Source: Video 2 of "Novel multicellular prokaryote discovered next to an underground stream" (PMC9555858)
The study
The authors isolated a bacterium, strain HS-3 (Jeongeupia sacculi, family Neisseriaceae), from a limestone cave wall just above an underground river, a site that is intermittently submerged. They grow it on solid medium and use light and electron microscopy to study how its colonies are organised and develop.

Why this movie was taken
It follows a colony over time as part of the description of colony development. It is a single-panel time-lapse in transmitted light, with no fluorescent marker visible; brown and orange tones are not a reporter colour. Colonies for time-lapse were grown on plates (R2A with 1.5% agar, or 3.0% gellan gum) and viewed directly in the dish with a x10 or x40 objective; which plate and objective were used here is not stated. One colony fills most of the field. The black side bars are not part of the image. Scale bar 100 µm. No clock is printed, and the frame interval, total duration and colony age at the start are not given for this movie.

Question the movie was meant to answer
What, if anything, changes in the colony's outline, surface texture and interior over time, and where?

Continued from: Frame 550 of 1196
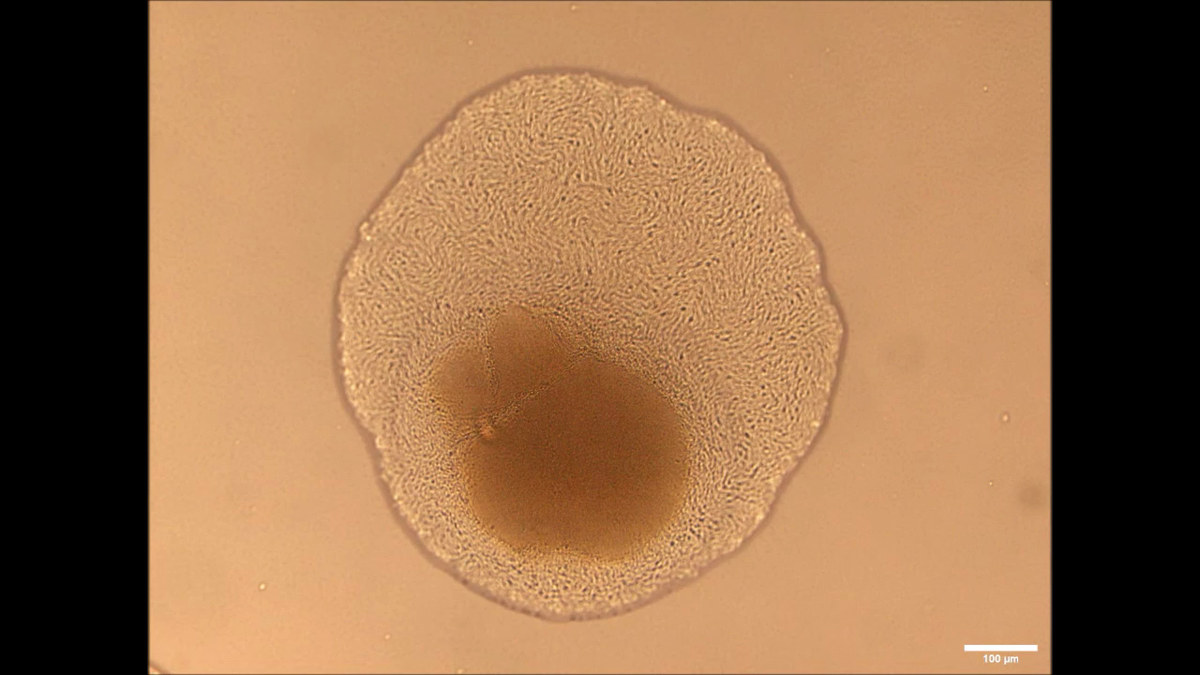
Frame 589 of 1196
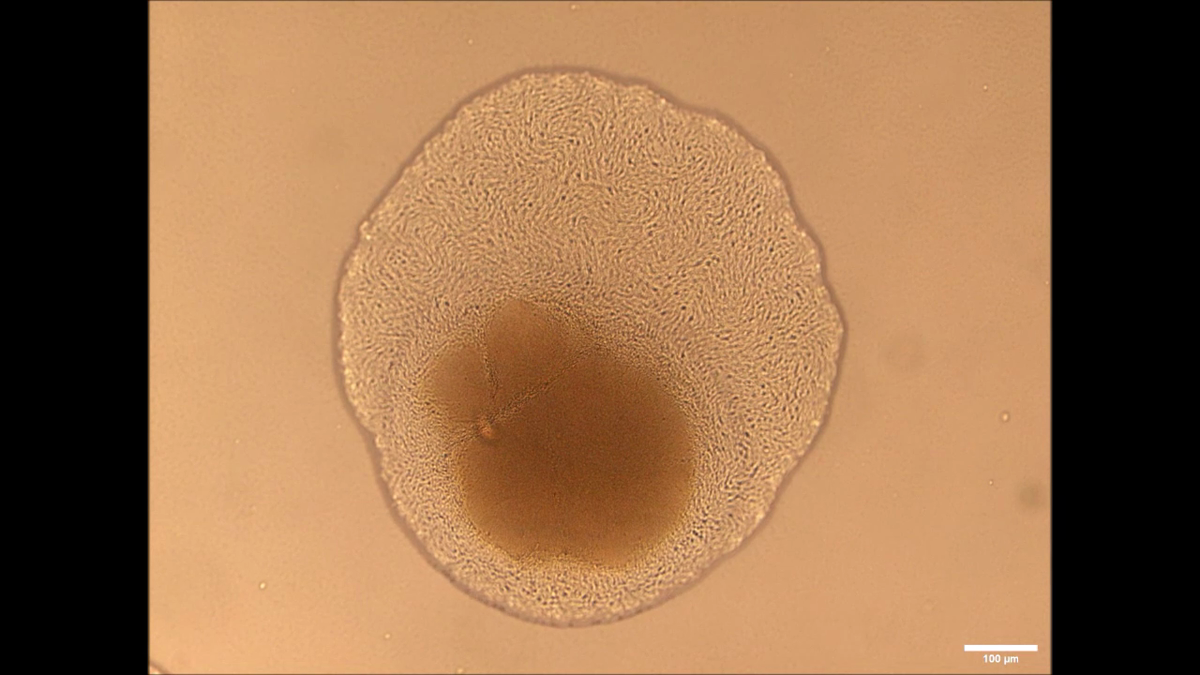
The enclosed mass is still growing and pushing its wrapping of aligned cells outward without breaking it. In about 65 min, if time points are evenly spaced, the main body widens by roughly 20 µm. Its edgeward front and the nearest margin each advance about 8 µm, so the bundles between them still transmit the load rather than thinning much. The opposite margin stays fixed. Lighting is steady here, and the mass darkens only slightly, so the new material, probably coccobacilli, goes at least partly into sideways spread.

The smaller domain nearest the flank moves its free front outward by about 15-20 µm, proportionally faster than the main body. Seams of weave still divide the domains. The main seam stays continuous from the old spot to the open weave and lengthens at its centreward end by about 15-20 µm, as the domains on either side advance together and trap more aligned cells between them. Fine striations converge on the nearly stationary old spot, which would fit bundles pinned or held under tension there, though attachment is not shown. No cells have escaped.

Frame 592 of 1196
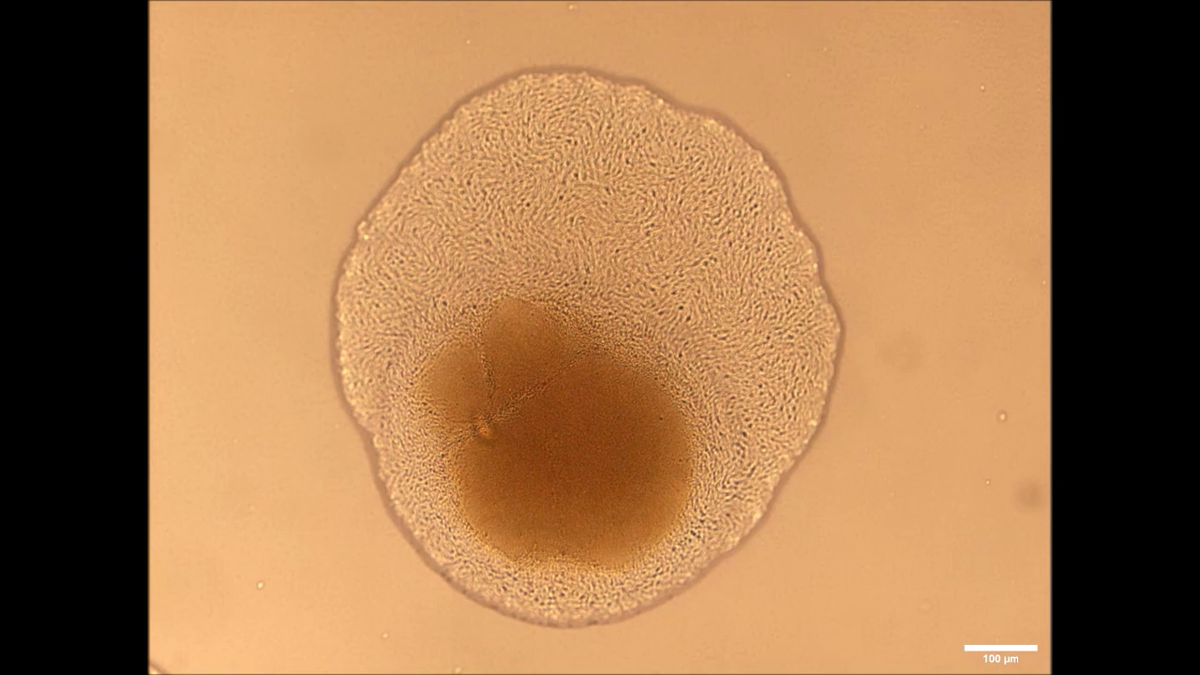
The enclosed mass keeps pressing on its wrapping of aligned cells, with no new phase and no rupture. This stretch spans only about one 10-min time point. Once the small shift of the whole view is discounted, the fronts of the main body and smaller domains move by no more than a few micrometres, about what the earlier pace predicts. The nearest margin stays smooth and closed, the flanking margin and its weave keep their form, and no cells lie on the gel.

The bare gel brightens at the same moment, so the altered contrast within the mass says nothing about cell density. The main seam runs unbroken from the old spot to the open weave, just as before the lighting changed. Aligned bundles therefore probably still separate the domains along most of their contact, converging on the old spot.

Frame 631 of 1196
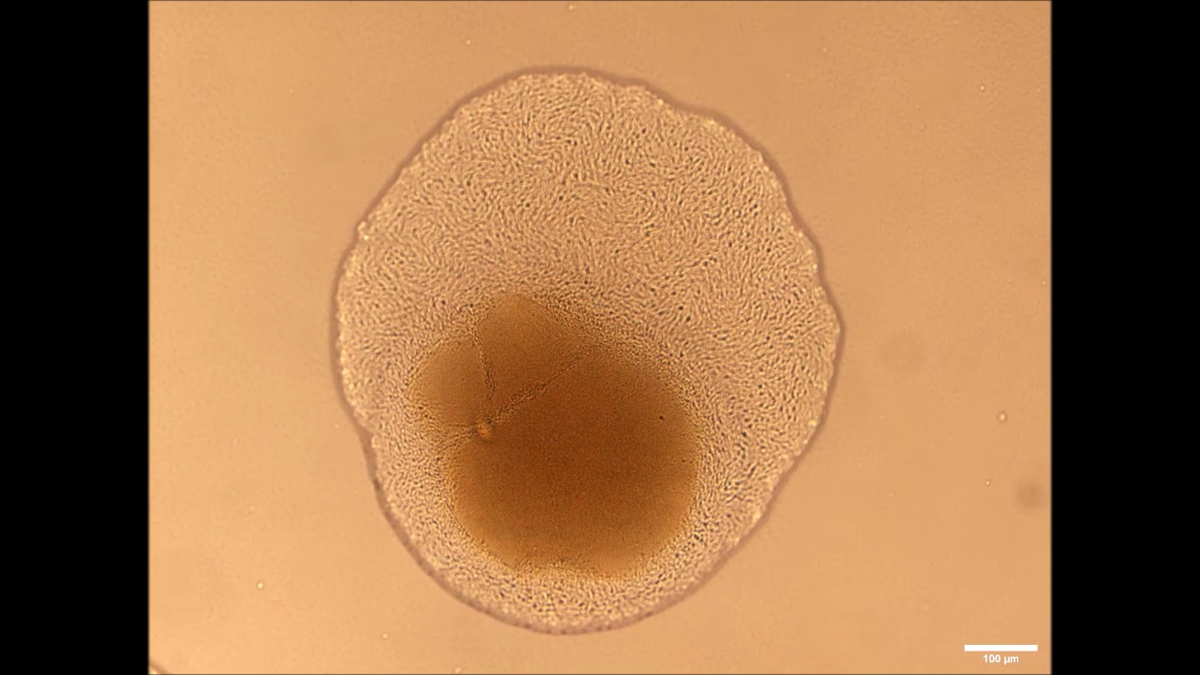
The enclosed mass keeps growing at about its earlier pace, and the aligned cells around it still carry the load without failing. In about 65 min, if time points are evenly spaced, the main body's edgeward front and the nearest margin each advance gradually by roughly 8 µm. The strip of bundles between them therefore moves outward almost as a unit, while the opposite margin stays fixed. The mass darkens only slightly, so new cells, probably coccobacilli, are mainly adding to sideways spread.

The smaller domains push their free fronts out by roughly 5-10 µm, and the seam between them lengthens as they advance. Both seams stay continuous to the nearly stationary old spot, supporting the idea that bundles there are held or balanced by pressure from both sides. The edgeward front also keeps a shallow indentation, where a stiffer or better-anchored group of bundles may resist more. The rim remains closed, with no cells visibly escaping onto the gel.

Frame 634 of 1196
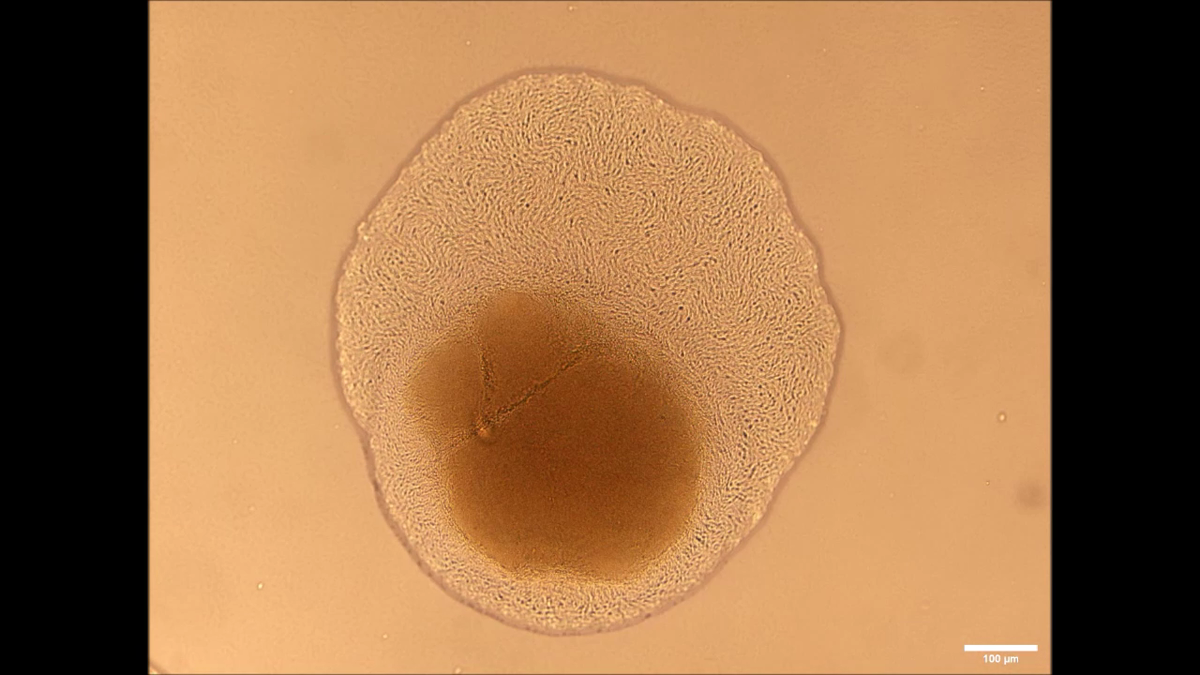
The enclosed mass probably just continues its slow push, with no rupture or new phase. This stretch spans only about one 10-min time point, and the fronts of the main body and smaller domains, like the nearest margin, move by no more than a few micrometres, close to the earlier pace. The rim stays closed and no cells lie on the gel.

The seams look suddenly darker and sharper, but the weave changes texture across the whole colony at the same moment, so a shift in focus explains this better than cells rearranging. The new focus still helps: both seams can be followed as narrow, textured lines converging on the old spot, with a short continuation on its edgeward side. Aligned bundles therefore probably still partition the domains. Their relief would fit furrows between domed masses of coccobacilli, pinned near the spot, though neither surface height nor attachment is shown.

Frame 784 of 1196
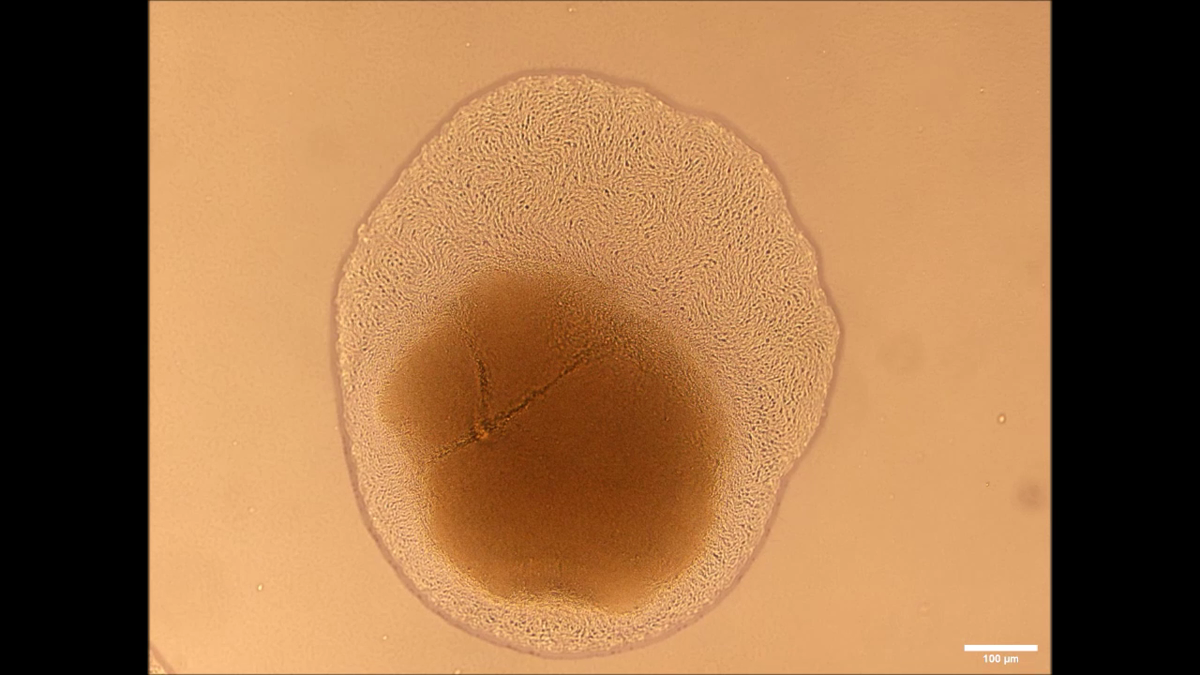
The enclosed mass is recruiting more of the colony edge into its outward push, and its wrapping of aligned cells still holds. If time points are evenly spaced, this takes about 4 h. The main body widens steadily to roughly 390 µm. Its edgeward front moves about 40 µm while the nearest margin moves about 30 µm, so the bundles between them are carried along and also slightly compressed. The flanking margin beside the smaller domains now yields too: its former notch is pushed out about 35-40 µm and smoothed away as the nearest domain advances by a similar distance. The opposite margin stays fixed.

The seams survive, and the branch edgeward of the old spot lengthens between the diverging fronts. The spot scarcely moves despite growth on all sides, which strengthens the case for anchorage or balanced pressure. The domains, probably full of multiplying coccobacilli, thus press together without visibly erasing their boundaries. No cells have escaped.

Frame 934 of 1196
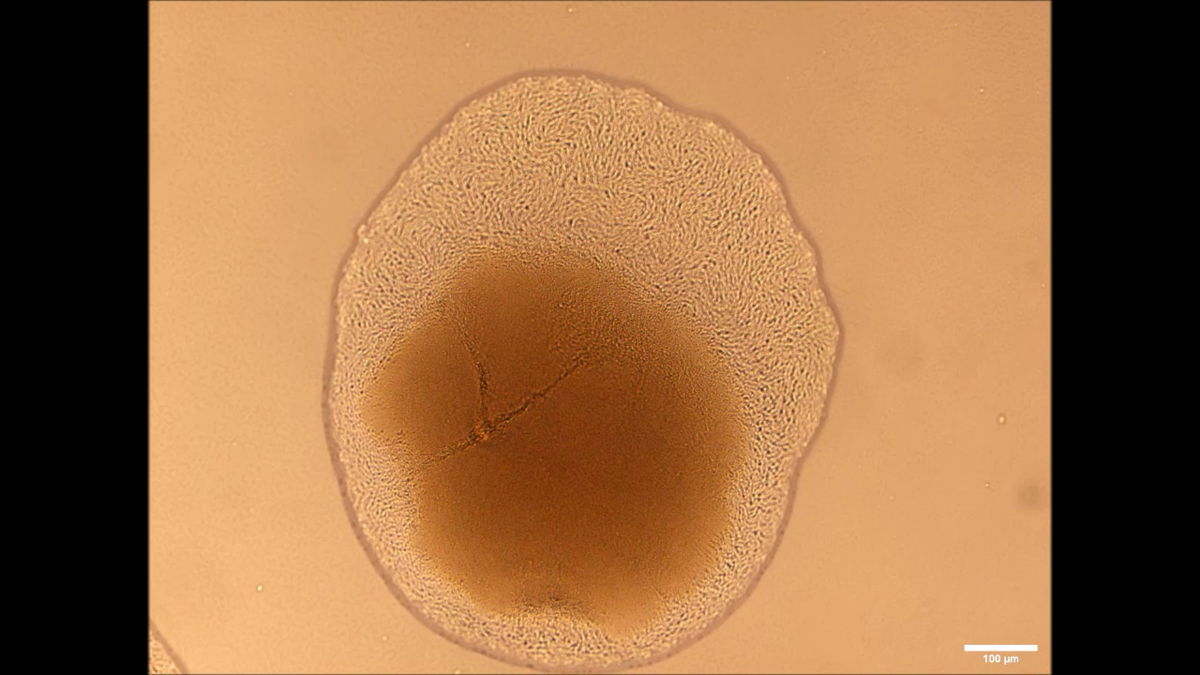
The enclosed mass is now concentrating its push where its wrapping is thinnest, so the load on the aligned bundles is becoming uneven. Over about 4 h, if time points are evenly spaced, the main body widens steadily by roughly 35 µm. Its edgeward front splits more clearly into two lobes. One lobe advances about 30 µm while the nearest margin moves only about 15 µm, thinning the weave ahead of it to roughly 40 µm. The indentation between the lobes lags and keeps its thicker band of bundles, supporting the idea of stiffer or better-anchored cells there.

The flanking margin beside the smaller domains moves out about 15-20 µm, and the margin on the other flank now yields too, softening its notch. The far margin still holds. The rim advances more slowly than before. Growth itself is probably slowing: the light blocked by the whole mass rises only about 15%, against about 45% over the previous 4 h, and its darkest part no longer deepens. Spreading the load along more of the rim could also contribute. The seams remain, and no cells have escaped, though the thinned strip is where the layer looks weakest.

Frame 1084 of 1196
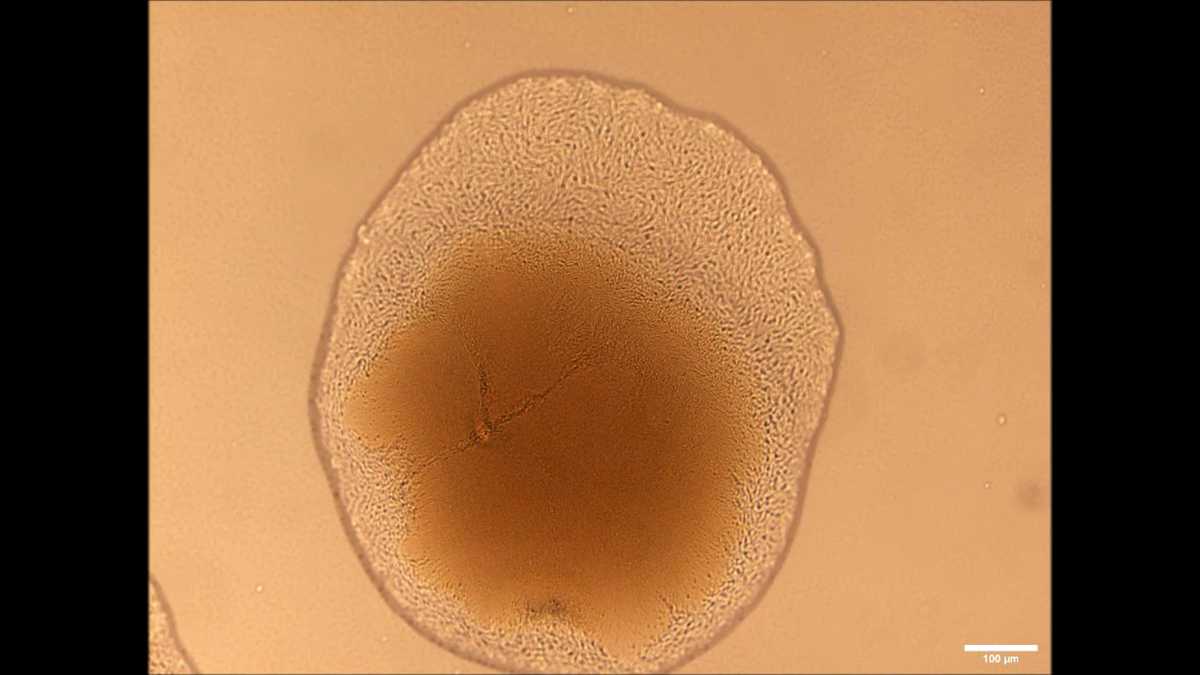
The enclosed mass is breaking its smooth front into fingers, so the aligned cells now resist it very unevenly. Over about 4 h, if time points are evenly spaced, the main body widens by roughly 35 µm. Its leading edgeward lobe advances about 30-35 µm as a narrowing wedge, so that only about 15 µm of weave remains visible ahead of its tip before the view ends, while the indentation beside it hardly moves and gathers dark, condensed texture. That strengthens the case for bundles anchored there, with coccobacilli, still unresolved, bulging around them. Smaller scallops appear on the flank where the outer seam meets the weave.

The light blocked by the whole mass rises by less than a tenth while its area still grows, so the advance now probably comes more from spreading than from new cells. Both flanking margins yield by about 15-20 µm, and the far margin still holds. The seams keep their place at the old spot but lose contrast, perhaps as cells overgrow them. No cells visibly escape, but the rim nearest the lobe has passed out of view, so a breach there cannot be excluded. A neighbouring colony's edge also advances toward this one, so outward expansion is not unique to it.

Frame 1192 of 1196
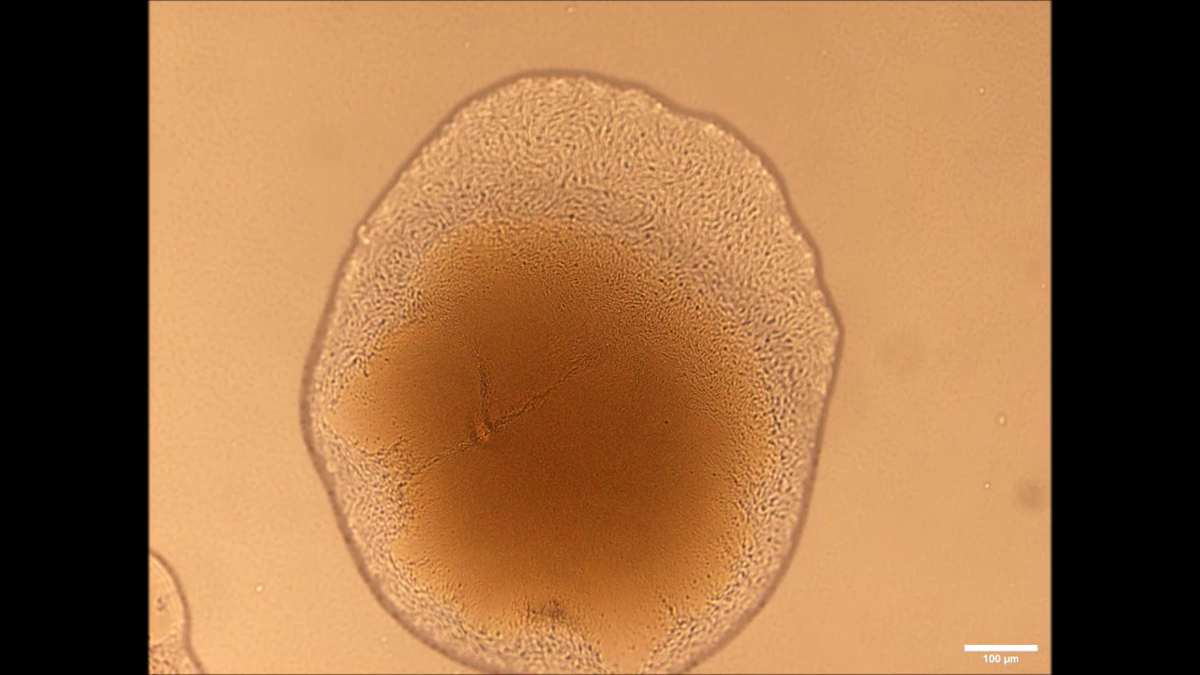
The enclosed mass is now forcing wedges through the aligned layer, and at its leading lobe the layer has parted as far as can be seen. If time points are evenly spaced, this takes about 3 h. At the start of this stretch the edgeward lobe ended in a narrow tip with weave still ahead of it; now its smooth front is about 50 µm wide where it leaves the view, and the bundles lean apart on either side. The rim there lies outside the view, so whether it has been breached is unknown. The domain beside the old spot advances by about 25-30 µm and tapers toward the flanking margin, which moves only about 15 µm and becomes angular just ahead of it. Roughly 30 µm of increasingly sparse weave remains there, with bundles on either side lagging as if parted.

The mass blocks almost no more light than before while its fronts creep on, so it is probably spreading and thinning rather than gaining many cells. The old spot, the condensed indentation and the far margin hold, consistent with uneven anchorage or stiffness. The neighbouring colony develops a rounded bulge whose inside is smooth and without weave, probably its own coccobacilli close to its rim. This suggests a repeatable developmental step. Visible release has not occurred: the movie nears its end with this colony's visible margin closed.

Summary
The colony behaves as an ordered layer of aligned cells, probably filaments, that confines a growing population inside it. Times assume that the captioned 33 h is spread evenly over the frames. The weave starts to fade at two sites in the outer half of the interior by about 2 h; by about 4.5 h these are clear smooth patches, and they soon merge. By about 10 h this domain is a darkening mass roughly 200 µm wide. It has carried the neighbouring bundles outward rather than overrunning them, as expected if the caption's coccobacilli multiply and stack there. From about 12 h it pushes out the nearest margin, and later both flanks, while the far margin stays put. Smaller domains grow beside it, divided by seams of weave that meet at a nearly stationary spot. After about 20 h the mass stops darkening and its growth slows. After about 26 h the front breaks into lobes and wedges, and by the end the leading lobe leaves the view as a smooth front about 50 µm wide between parted bundles. The visible rim stays closed; the rim facing that lobe is out of view, so escape there was neither seen nor excluded.

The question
The movie answers the question clearly for where and in what order change occurs, but only partly for its cause. The interior changes first: the weave is lost off-centre while the outline holds (frames 69-193). The domain then thickens and parts the weave (358), and the nearest margin bulges and smooths (443-634). The flanks follow (784-1084), ending in pointed or open fronts (1192). The far margin and much of its weave persist. Some abrupt darkening and sharpening, as at 550 and 634, comes from lighting or focus. Single cells are not resolved, so the coccobacillus identity rests on the caption and on a published commentary, which describes coccobacilli forming between stacks of filamentous cells and being ejected when the colony is immersed (PMC9553208). Nothing here shows immersion, and the named crowding-out is visible as internal pressure, bulging and parting of the layer, not as release.

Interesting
1. Seams of weave survive between domains and meet at the old pale spot, which hardly moves (550-1192). Bundles may be anchored there, or opposing pressures may balance. Confidence in the persistence is high; in anchorage, low. Cutting a seam with a laser and measuring recoil, with electron microscopy of the spot, would separate these.

2. The edgeward front splits into wedges while neighbouring bundles lag (934-1192), at a time when the mass gains little further optical density. Local alignment or adhesion may decide where the layer parts, and stored pressure or spreading may drive it more than new growth. Confidence is moderate. Mapping bundle direction beforehand would test whether it predicts wedge sites, as would changing gel stiffness.

3. Change starts at several off-centre sites, although the commentary places coccobacilli at the colony centre, and a neighbouring colony shows a similar smooth bulge late (1192). This could reflect a local trigger such as nutrient, oxygen or crowding, plus a developmental clock. Confidence is low, with one full colony and part of another. Time-lapse of many colonies with labelled cells and a division or morphology reporter, at varied nutrient and spacing, would test it.

